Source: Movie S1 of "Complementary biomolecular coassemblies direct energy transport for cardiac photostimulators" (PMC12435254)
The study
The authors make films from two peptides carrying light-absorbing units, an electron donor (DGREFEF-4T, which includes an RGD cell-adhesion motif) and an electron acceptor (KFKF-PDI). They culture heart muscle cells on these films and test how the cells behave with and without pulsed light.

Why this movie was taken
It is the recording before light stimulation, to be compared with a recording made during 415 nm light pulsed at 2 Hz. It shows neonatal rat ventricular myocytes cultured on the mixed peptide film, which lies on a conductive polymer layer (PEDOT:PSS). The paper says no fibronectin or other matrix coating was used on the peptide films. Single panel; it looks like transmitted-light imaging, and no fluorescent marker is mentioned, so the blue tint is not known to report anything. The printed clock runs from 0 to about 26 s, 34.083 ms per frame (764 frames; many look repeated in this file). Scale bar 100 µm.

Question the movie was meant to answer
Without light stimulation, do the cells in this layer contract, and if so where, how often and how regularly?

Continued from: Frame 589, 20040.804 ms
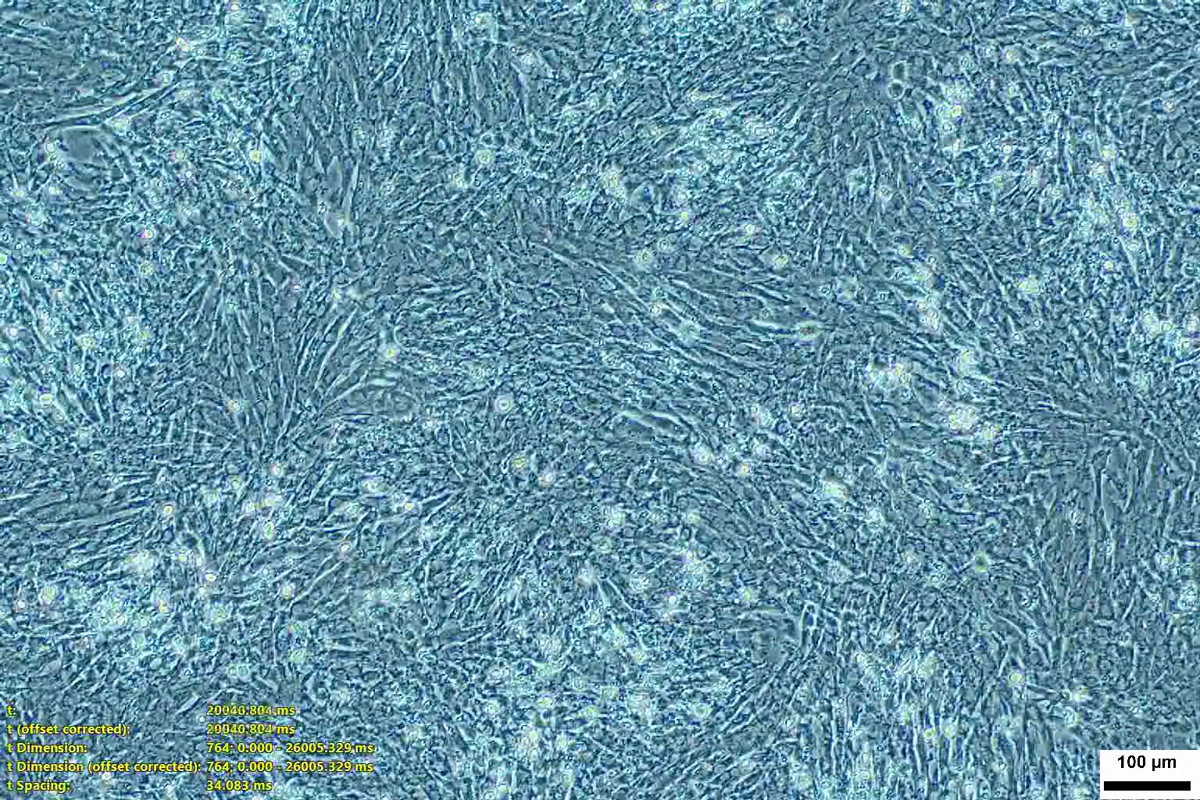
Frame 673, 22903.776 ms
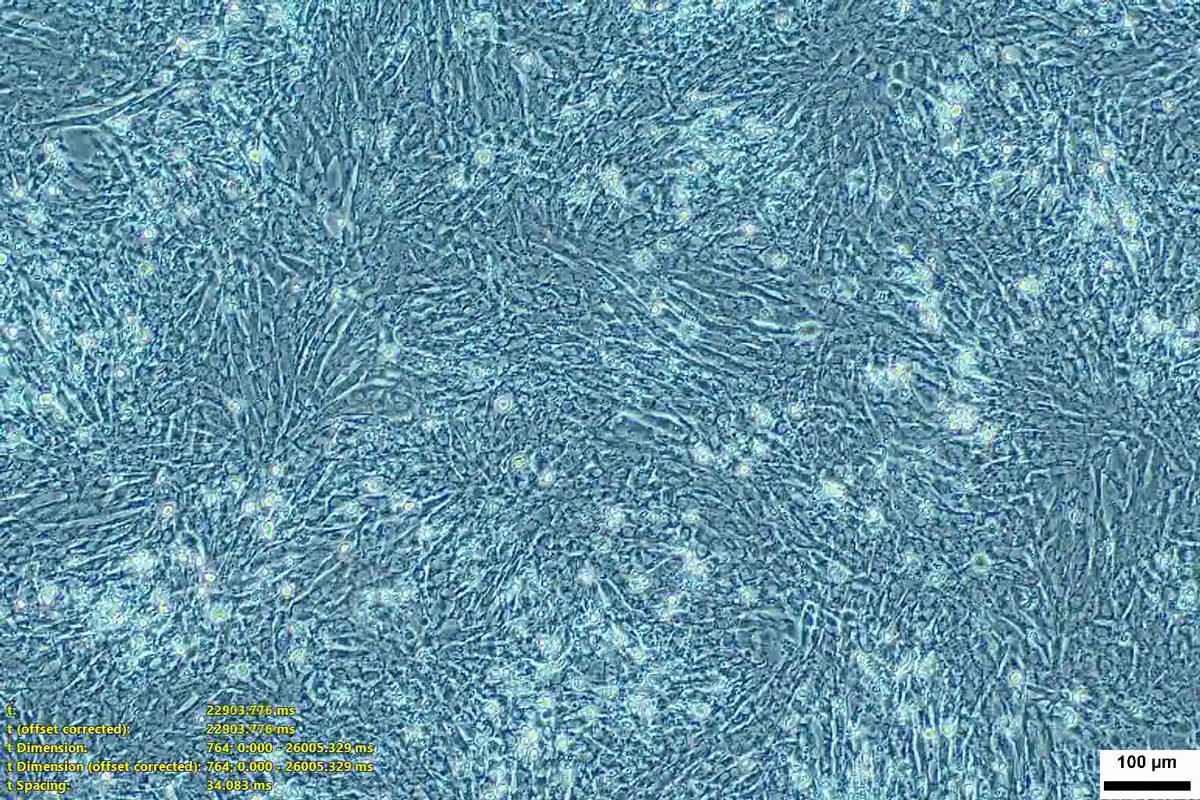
The myocyte sheet stays mechanically at rest through another 2.9 s, bringing the visible quiet to about 23 of the 26 s. The cells meeting at the root of the fan-like array, the oblique bundles below it and the rounded bodies among them hold their spacing. The slight softening of fine texture there draws no neighbours inward, so it is more likely compression than shortening.

The picture is mostly renewed about every 0.41 s, so a single short twitch could have risen and relaxed between renewals. This interval therefore argues against sustained contracture more firmly than against one isolated beat. A steady strong beat at 1 or 2 Hz would nevertheless have met the renewals at changing phases and shown itself.

Most myocytes are probably still in diastole. If many spindle-shaped cells are fibroblasts, they could be diluting the contractile tissue and separating myocyte groups, but without a cell-type marker that remains a guess.

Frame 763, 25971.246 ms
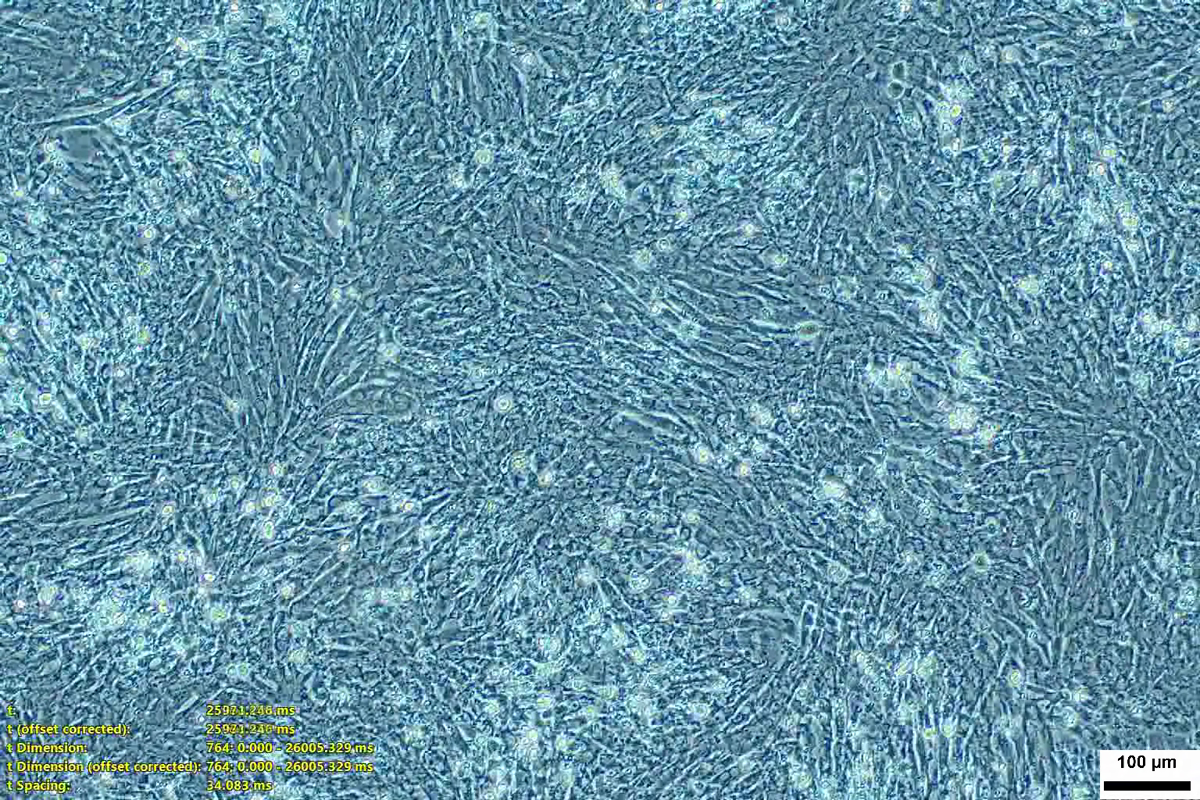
The myocyte sheet ends the recording as it began, with no visible contraction over this last 3.1 s. The cells converging at the root of the fan-like array, the oblique bundles below it and the rounded bodies among them keep their spacing. The field has moved only as a whole, about 2 µm in one steady direction since the start, which is stage drift rather than shortening.

The file renews the picture about every 0.41 s, out of step with 1 or 2 Hz, so a steady strong beat at either rate would have been caught at many phases. After the first half second, no neighbourhood of cells shifts against the rest by more than about 0.3 µm.

For the movie's question, no beating site, rate or regularity can be assigned: over 26 s the layer shows no sustained, strong spontaneous rhythm, though rare or very weak twitches could be missed. The myocytes are probably resting with relaxed sarcomeres and no effective pacemaker, or are between widely spaced bursts. This recording alone cannot show whether they remain excitable; a clear response to light pulses would show that at least some can still contract.

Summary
Neonatal rat ventricular myocytes, probably with some fibroblasts, form a nearly continuous sheet on the peptide film. Integrins may hold them through the donor peptide's RGD motif or through matrix the cells secrete. In such cultures generally, a spontaneously firing cell excites its neighbours through gap junctions; calcium then activates the sarcomeres, and shortening pulls on attached cells and the film.

That cycle was not visible here. From about 0.5 s to the end, no neighbourhood of cells shifted against the rest by more than about 0.3 µm, and the shifts had no shared pull and recoil. The whole field slid about 2 µm in one steady direction, which is stage drift. Small texture changes followed the file's picture renewals without pulling neighbours. The cells also stayed spread and attached, with no sustained shortening.

The sheet was therefore mechanically quiet, most likely with relaxed sarcomeres and no pacemaker effective during these 26 s. Electrical activity with little shortening would look the same.

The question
I saw no contraction, so I can assign no beating site, rate or regularity. The movie argues well against a strong, regular, sheet-wide rhythm at 1 or 2 Hz: the picture is mostly renewed about every 0.41 s, so beats at those rates would be met at changing phases. It cannot exclude rare twitches between renewals, weak local shortening or silent action potentials, and the first second is poorly recorded.

The companion recordings put this quiet in context. What looks like the same sheet, recorded under 2 Hz light, stays equally still for about 95 s and then develops repeated, sheet-wide movements of about 1 µm, so its cells could contract. The delay means light did not simply drive a beat with each pulse from the start, and without a matched recording of the same length in the dark a late spontaneous onset is not excluded. Another field on the film beats in bursts before light, and so does the glass control, whose pauses last from about 9 to nearly 60 s. A 26 s silence could thus be one long pause. In other neonatal rat layers, pauses over 3 s were seen in only 5 to 24% of samples (PMC4452796), so such pauses are not the usual state.

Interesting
1. The elongated cells form neighbourhoods of different orientation that meet at fan-like junctions. I am confident of the pattern; that it arises from crowding and mutual alignment is a guess. Such junctions could redirect or slow excitation. Orientation maps combined with voltage imaging during paced beats would test this.

2. Rounded bodies cluster in some areas and stay put for 26 s. They are probably dying or poorly spread cells stuck to the sheet, perhaps marking uneven film or seeding (moderate to low confidence). Viability and caspase stains, compared with film-thickness maps and a fibronectin-coated control, would help.

3. A smooth, oval area, roughly 50 by 35 µm, lies beside a long curved cell and persists throughout. It could be a very flat, spread cell, possibly a non-myocyte, or a gap exposing the film (low confidence). Staining nuclei, membranes, troponin T and vimentin would separate these, and would also show whether non-myocytes are abundant enough to help explain the quiet.

